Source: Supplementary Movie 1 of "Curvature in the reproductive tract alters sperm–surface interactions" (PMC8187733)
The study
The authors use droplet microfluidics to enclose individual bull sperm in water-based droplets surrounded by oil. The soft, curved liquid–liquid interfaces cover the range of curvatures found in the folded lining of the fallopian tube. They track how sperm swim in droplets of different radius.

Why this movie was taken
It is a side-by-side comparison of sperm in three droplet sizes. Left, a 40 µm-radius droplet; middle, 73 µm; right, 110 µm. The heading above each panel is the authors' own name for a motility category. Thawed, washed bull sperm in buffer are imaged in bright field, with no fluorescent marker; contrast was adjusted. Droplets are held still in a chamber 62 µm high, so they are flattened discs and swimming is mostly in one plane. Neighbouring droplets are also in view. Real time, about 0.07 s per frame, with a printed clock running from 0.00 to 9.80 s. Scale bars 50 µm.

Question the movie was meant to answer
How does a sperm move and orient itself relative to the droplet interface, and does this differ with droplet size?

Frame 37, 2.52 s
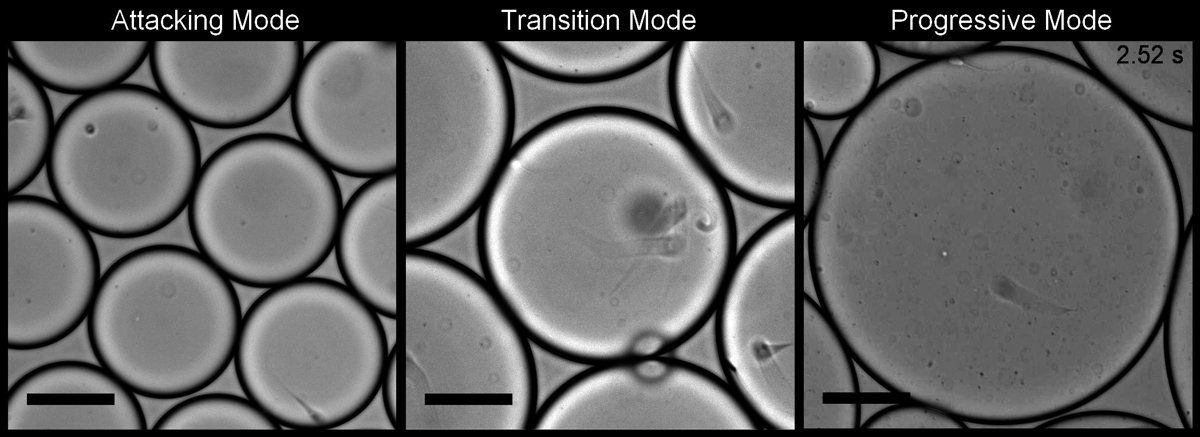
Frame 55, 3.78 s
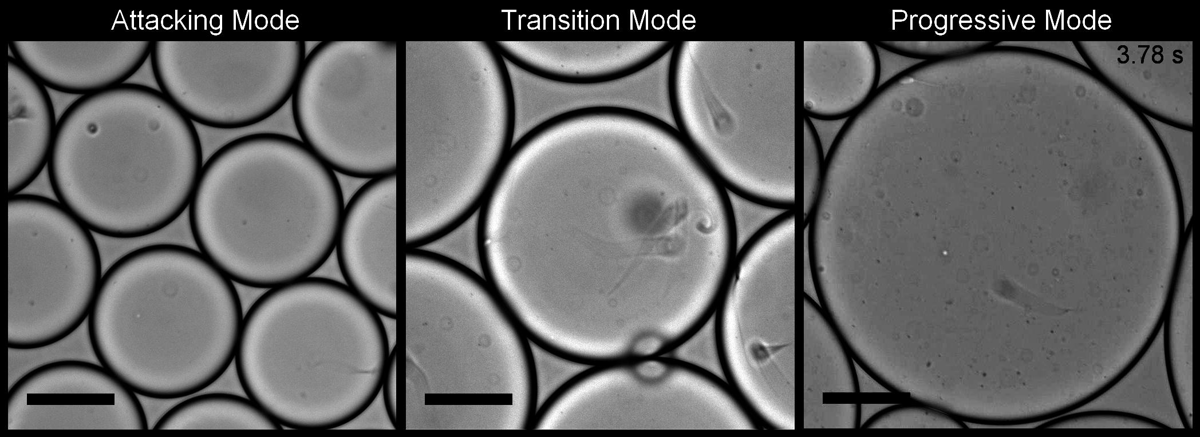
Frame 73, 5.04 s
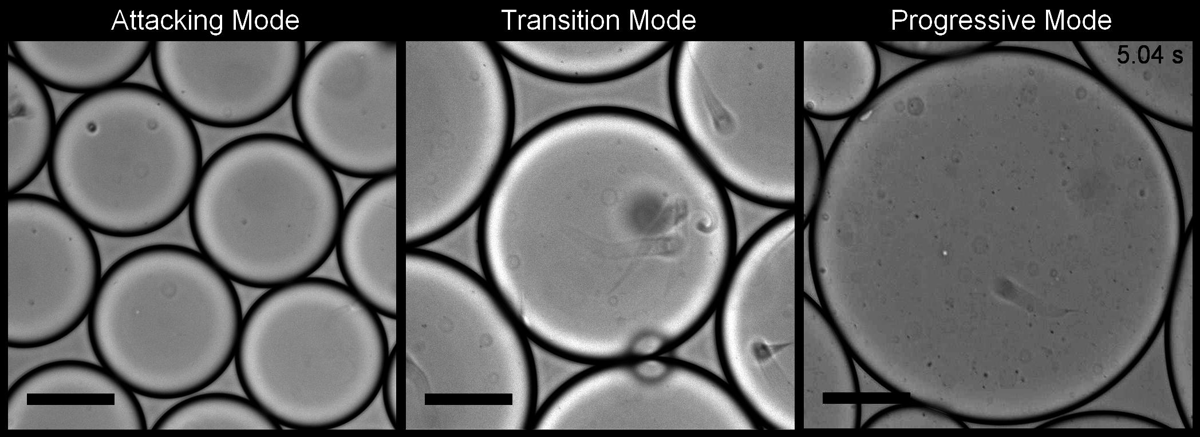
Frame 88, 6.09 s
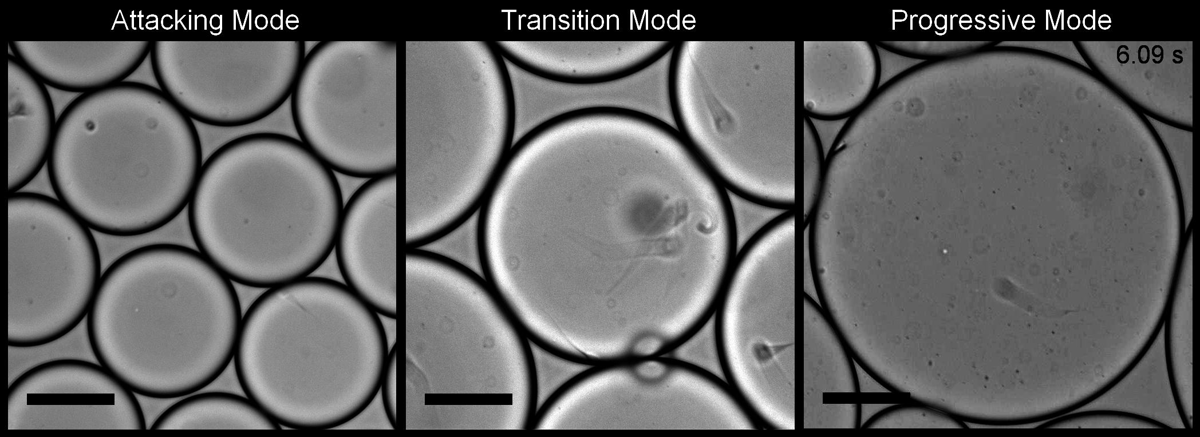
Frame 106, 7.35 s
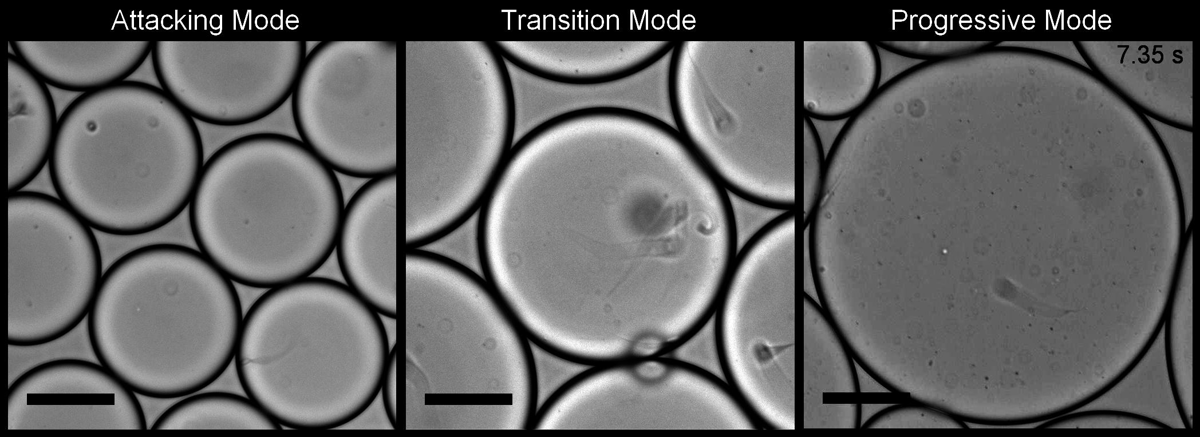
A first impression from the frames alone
Body swings may be the projection of a rolling, out-of-plane motion instead of a planar side-to-side beat. In the small droplet, some frames show a fairly broad head with a faint tail (77, 89), while others show a sharp, dark tail reaching inward (69, 81, 93, 109). In the medium droplet the head also switches between broad and bright and thin and dark while body angle switches between low and steep. If a curved cell rolls about its long axis with its head against the wall, its tail would sweep a cone. Seen from above, it would alternately point inward, lie along the rim and leave focus. That single motion could produce both the head flashes and the angle swings that the notes attribute mainly to the beat. The phase link is a hypothesis, because this sampling is too sparse and edge optics affect head brightness.

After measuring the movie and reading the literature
Sperm may roll while pushing on droplet walls
Four bull sperm swimming along droplet walls kept flashing between dark and pale head views, and in three of them the flashing was tied to the shape of the tail, which fits rolling (already known for bull sperm), although a single focal plane cannot prove it.

The deciding test, high-speed imaging in several focal planes, cannot be made from these movies, and two tests came out against rolling: head width does not fall into edge-on and face-on classes in any of four cells, and in the large-droplet cell the link between head and tail disappeared under a stricter check.

What is plainly seen is that sperm pressing along a droplet wall flash. The head turns from black to pale or bright and back. I followed four cells through every frame: the three in this movie and an independent one in Supplementary Movie 3. In all four, head contrast changes sign and varies more than empty rim does. The Movie 3 head is nearly stationary, so travel along an uneven rim is not the cause.

Head view is tied to tail shape in three of four cells. A first analysis gave four of four, but its tail region overlapped the head-scoring region. Starting the tail at 18 µm left the small, medium and Movie 3 cells above all time-shifted controls; at 20 µm only two remained. Head contrast tracks the size of the angle swing in two of four cells after adjustment (Movie 3 and medium), and the Movie 3 dark/pale difference is not significant when only sharp-tail frames are kept.

The original description was partly right. Broad heads with faint tails hold in the medium and large droplets but not the small one, where dark heads go with sharp tails. Nor does one motion explain both: in Movie 3 head contrast and signed angle peak at different apparent frequencies and are not coherent. If the cells roll, rolling more likely modulates how much of an ordinary beat is visible. A head bobbing or pitching through focus remains a serious rival. Frame rates alias the beat, so no roll rate can be given.

The paper mentions a conical flagellar envelope but treats motion as mainly two-dimensional and measures angles in projection; I found no discussion of rolling in the text read, and none of Figs 1-6 or Supplementary Figs 4, 5, 9 and 10 scores head view. Rolling of bull sperm, read from changing head appearance, is established in bulk and near flat walls. What remains is a modest new setting and a caution that part of the spread in angle of attack could be projection. That caution rests on four cells and was not tested against the paper's averages.

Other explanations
1. Out-of-plane pitching or bobbing of the head through focus without full rotation (about 25%): explains bright/dark reversal and a link to tail shape, and fits the unsplit head width. Against: the broad transparent versus compact black heads in Movie 3 look like different head views, by eye only. Not excluded.
2. Purely planar beat, head yawing in the image plane, contrast set mainly by rim optics (about 10%): against, sign reversals in a nearly stationary head and an angle link that survives depth adjustment in Movie 3 and medium. For: head contrast does vary with depth in Movie 3 (rho 0.34), and in the large droplet no link to the tail remained.
3. Aliasing: certain as a limit; prevents naming beat or roll rate but does not create a within-frame head-tail link.

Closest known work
Nearest: PMC4667638 (opened, passages), bull and human sperm: body rotation in bulk gives repeating variation of head area in bright field, from a 3D helical wave; near-wall modes also have a continuously rotating head; planar only within 1 µm of glass. Same: species, optical signature. Different: rigid flat glass, no droplet, no angle of attack.
PMC8387022 (opened, passages): bovine sperm rolling detected from head light intensity and linked to wall navigation. Different: phase contrast, reservoirs, no soft curved interface.
PMC4354980 (opened, passages): mouse sperm rolling tied to the beat, read from head light scatter; tethering at the head base prevented rolling.
PMC6023239, PMC10729817 (abstracts only): 4D imaging of rolling in mouse and head rotation in human sperm.
Left as new: only the setting, a head pressed against a soft curved interface, and the caution about projected angles.

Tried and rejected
Tail-predicts-head in 4 of 4 cells: withdrawn; overlap of scoring regions accounts for the large cell, and 3 of 4 remain. Head width as a view readout: no clear split. Raw correlation with signed angle: weak (-0.13, -0.01, 0.06), except large 0.26 (p=0.0008). Naming a beat or roll rate: aliased, and head and tail peaks differ. Small-droplet link to |angle deviation| (rho 0.20): gone after excluding rim-locked angles and adjusting. Large droplet: contrast with |deviation| has the opposite sign and is not significant. Movie 6 not scored.

